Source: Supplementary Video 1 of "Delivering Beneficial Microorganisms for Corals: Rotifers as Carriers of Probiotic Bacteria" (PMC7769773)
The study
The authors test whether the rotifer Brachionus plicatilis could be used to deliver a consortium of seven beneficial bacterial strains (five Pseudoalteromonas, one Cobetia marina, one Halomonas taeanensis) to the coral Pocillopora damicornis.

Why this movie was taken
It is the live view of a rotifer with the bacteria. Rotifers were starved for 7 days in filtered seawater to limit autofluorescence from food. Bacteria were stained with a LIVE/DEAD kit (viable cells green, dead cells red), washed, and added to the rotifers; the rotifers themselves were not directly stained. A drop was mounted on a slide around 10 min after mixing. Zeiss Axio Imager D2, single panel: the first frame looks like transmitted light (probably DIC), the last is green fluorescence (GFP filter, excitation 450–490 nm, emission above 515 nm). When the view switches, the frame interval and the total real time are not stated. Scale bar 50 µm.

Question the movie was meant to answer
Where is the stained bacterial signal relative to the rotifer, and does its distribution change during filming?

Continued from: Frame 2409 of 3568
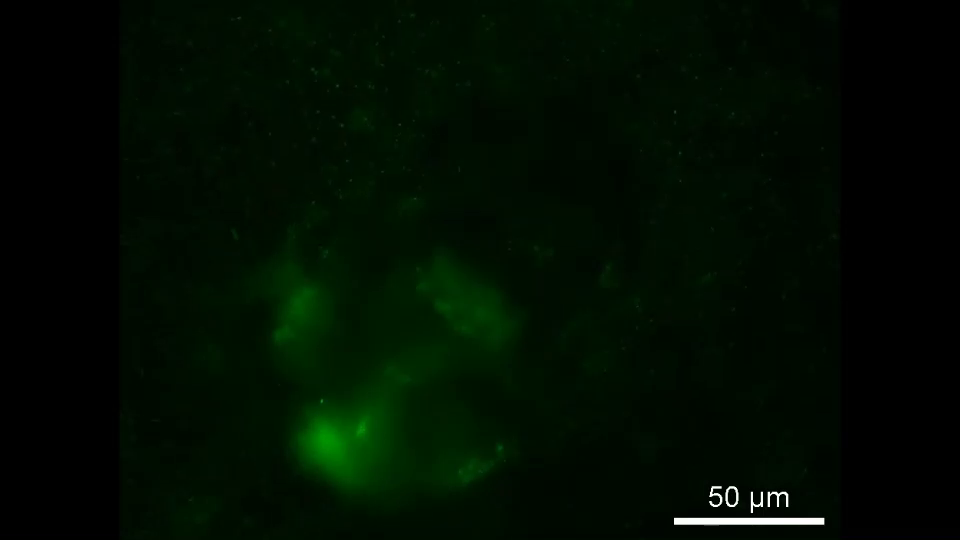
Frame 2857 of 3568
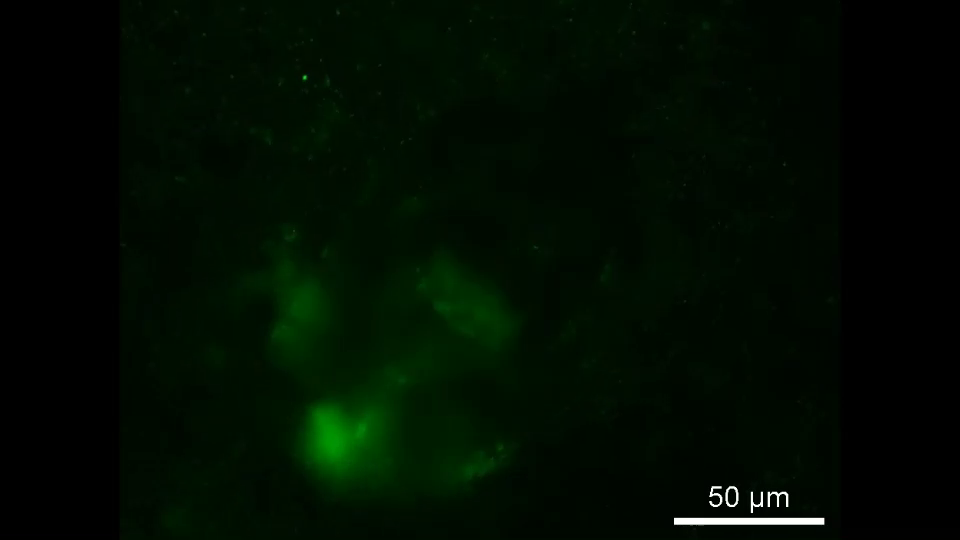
The rotifer's ciliary current keeps moving free bacteria past its corona, yet there is no net transfer of retained bacteria into the body. Midway through, the corona, flank and band signals all blur together while scattered cells outside the flank sharpen; the original pattern then returns. Because this reverses without displacement, it is a pass through another focal plane, not dispersal and return.

Afterward, free cells approach from ahead of the corona at about 0.5–0.6 µm per frame. A few that come close move faster, about 0.8 µm per frame inward just in front of a coronal lobe and more than 1 µm per frame rearward just behind it, so much of what the cilia draw in is thrown back along the flank rather than swallowed.

Back among the organs, the band over the presumed mastax and stomach regains its lumpy texture, and part of the coronal signal takes on a firmer, more compact edge. The coronal deposit may therefore have a deeper component, perhaps bacteria in the buccal region or stained mucus. A thin bright mark along the faint trail between corona and band could be cells or a tissue fold in the feeding tract, but it does not advance.

The band neither brightens nor lengthens, so ingestion remains plausible but unproven, and any uptake may predate filming.

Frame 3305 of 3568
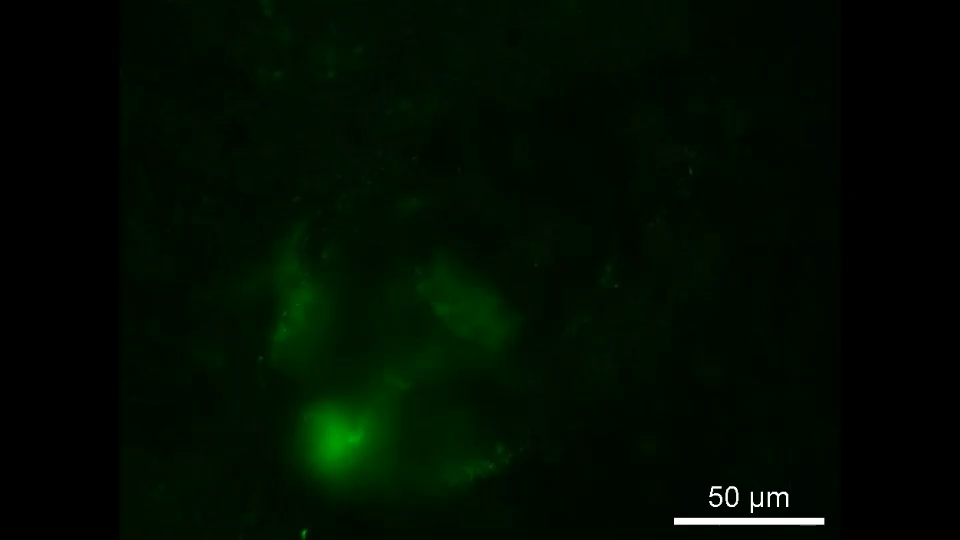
The rotifer still shows no transfer of stained bacteria from its corona into its body, although its ciliary current runs on. The band over the presumed mastax and stomach keeps its length, place and approximate brightness, and the mark on the trail from the corona does not advance. A gut being filled or emptied by peristalsis should shift or reshape this signal, so any contents are being held, or the signal comes from the gut wall.

Separate cells briefly sharpen around the rim of the coronal patch and at the hind end of the flank cluster. By the end the patch is smooth and rounded, and other flank cells, nearer the corona, are sharp instead. This sequence fits focus moving through a layered coat of bacteria better than detachment, although loss of a few cells cannot be excluded.

Free bacteria continue to approach from ahead of the corona at about 0.5 µm per frame and to leave rearward. Early on, one bright cell is carried more than 20 µm farther from the corona before leaving view, at the earlier pace. A small clump appears briefly beside the flank without visibly joining it. The current therefore brings bacteria to the corona without detectable delivery to the mouth.

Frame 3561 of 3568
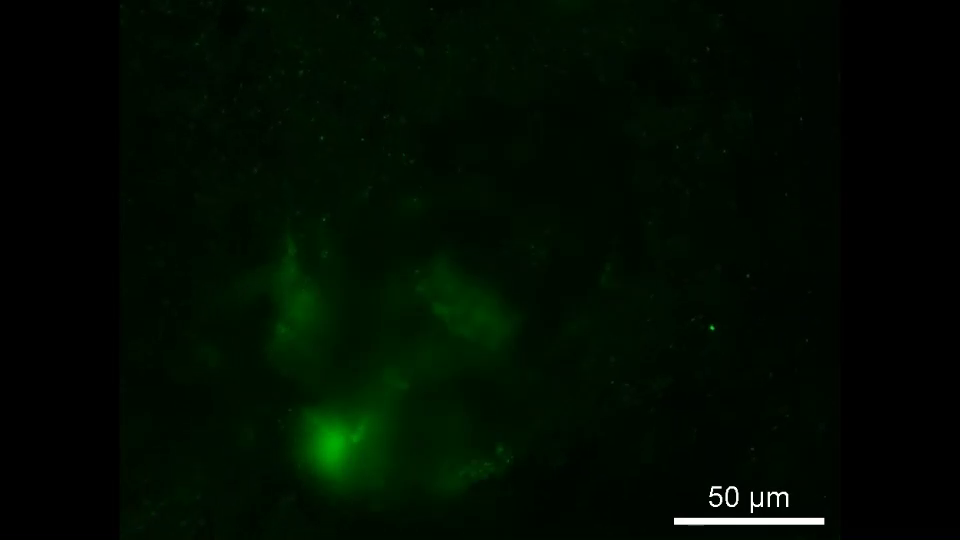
The rotifer ends the movie with its bacteria still partitioned: retained cells stay at the corona and flanks while the ciliary current drives free ones past. One bright free cell comes away from beside the coronal lobe opposite the main patch and travels about 70 µm along a path that bends toward the hind end. It leaves the lobe at about 0.7 µm per frame and slows to about 0.3 as it recedes. A cell flung off by the coronal cilia would slow in this way; uniform drop flow or steady swimming would not explain it. Ahead of the corona, other cells are still drawn in at about 0.5 µm per frame.

The small cells appearing across the water beyond the flank sharpen together with the flank's hind tip, so refocusing explains them better than arrival. The lobe's short row again resolves into separate held cells.

The streak near the presumed mouth and the band over the mastax and stomach do not advance, fill or empty. The movie therefore shows an active feeding current and bacteria retained around the feeding apparatus, with a possible gut signal, but not ingestion itself.

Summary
*Brachionus* normally feeds by driving water with its coronal cilia to the mouth, then through the grinding mastax to the stomach. In this movie, the rotifer stays in place with its coronal cilia beating throughout, but no swallowing, chewing or gut movement is resolved. Times are frame numbers because real time is not stated.

From 1 to about 1777, transmitted light moves through its depth. With focus held still at the start (1 to about 60), only the coronal lobes and the field leading to the mouth are in motion; the mastax is quiet. The focal pass reveals lorica, presumed gut and eyespot (1049), plus bacteria-sized grains around the corona and flanks. The grains vanish and return with focus, so this is not uptake.

By 1785, fluorescence shows stained bacteria in the water, a bright coronal patch, flank clusters and a fainter band over the presumed mastax and stomach. From 1785 to 3561, free cells trace the feeding current: they approach the corona at about 0.5 µm per frame, loop in a vortex beside one lobe, and are swept rearward along both flanks, slowing to about 0.2 µm per frame far away. The deposits hold position. Their texture changes with focus: the coronal patch resolves into cells from 1961 to about 2060, and the band is lumpier at other depths.

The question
The movie answers this partly. Stained bacteria are in the water and concentrated at the corona and front flanks, with a short row on the opposite coronal lobe (1857, 1961, 3561). Separate cells resolve in the coronal and flank deposits at 1961. Around 2035 the patch shares a plane with single cells that hold still across the field, so part of it probably sits on the glass beside the corona. A fainter band overlies the presumed mastax and stomach, joined to the corona by a weak trail. It probably lies inside the body, but gut autofluorescence or cells on the opposite face remain possible.

The distribution shows no net change. Free cells circulate in the ciliary current, but the deposits neither migrate nor spread, and the band neither fills nor empties; it dims by roughly a sixth, and the dark hind body dims similarly, which suggests bleaching. The switch between 1777 and 1785 reveals the stain rather than uptake. Ingestion is not shown, and any uptake may predate filming.

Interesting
First, the feeding current is visible in the bacteria themselves. Outward flow near one lobe falls from about 0.6 µm per frame roughly 50 µm away to 0.2 beyond 100 µm, and one cell leaving the opposite lobe slows from about 0.7 to 0.3 (3361 to 3561). I am confident that the cilia drive this flow, yet many cells bypass the mouth. High-speed tracking of cells and inert beads near the mouth would show what fraction is captured.

Second, the cilia beat while the jaws appear still. A starved or compressed animal may pump water without swallowing, or reject cells too small or too crowded. My confidence is low, because chewing could be brief or out of focus. High-speed imaging of free and mounted rotifers, with unstained-bacteria controls, would separate these and test the band's origin.

Third, bacteria are held unevenly, densely at the corona and one front flank. The current may deposit cells there in mucus, on the lorica or on the glass, so some of this signal might not travel with the animal. I am fairly sure of retention, not of adhesion to the rotifer. Washing followed by confocal stacks and electron microscopy would test it.

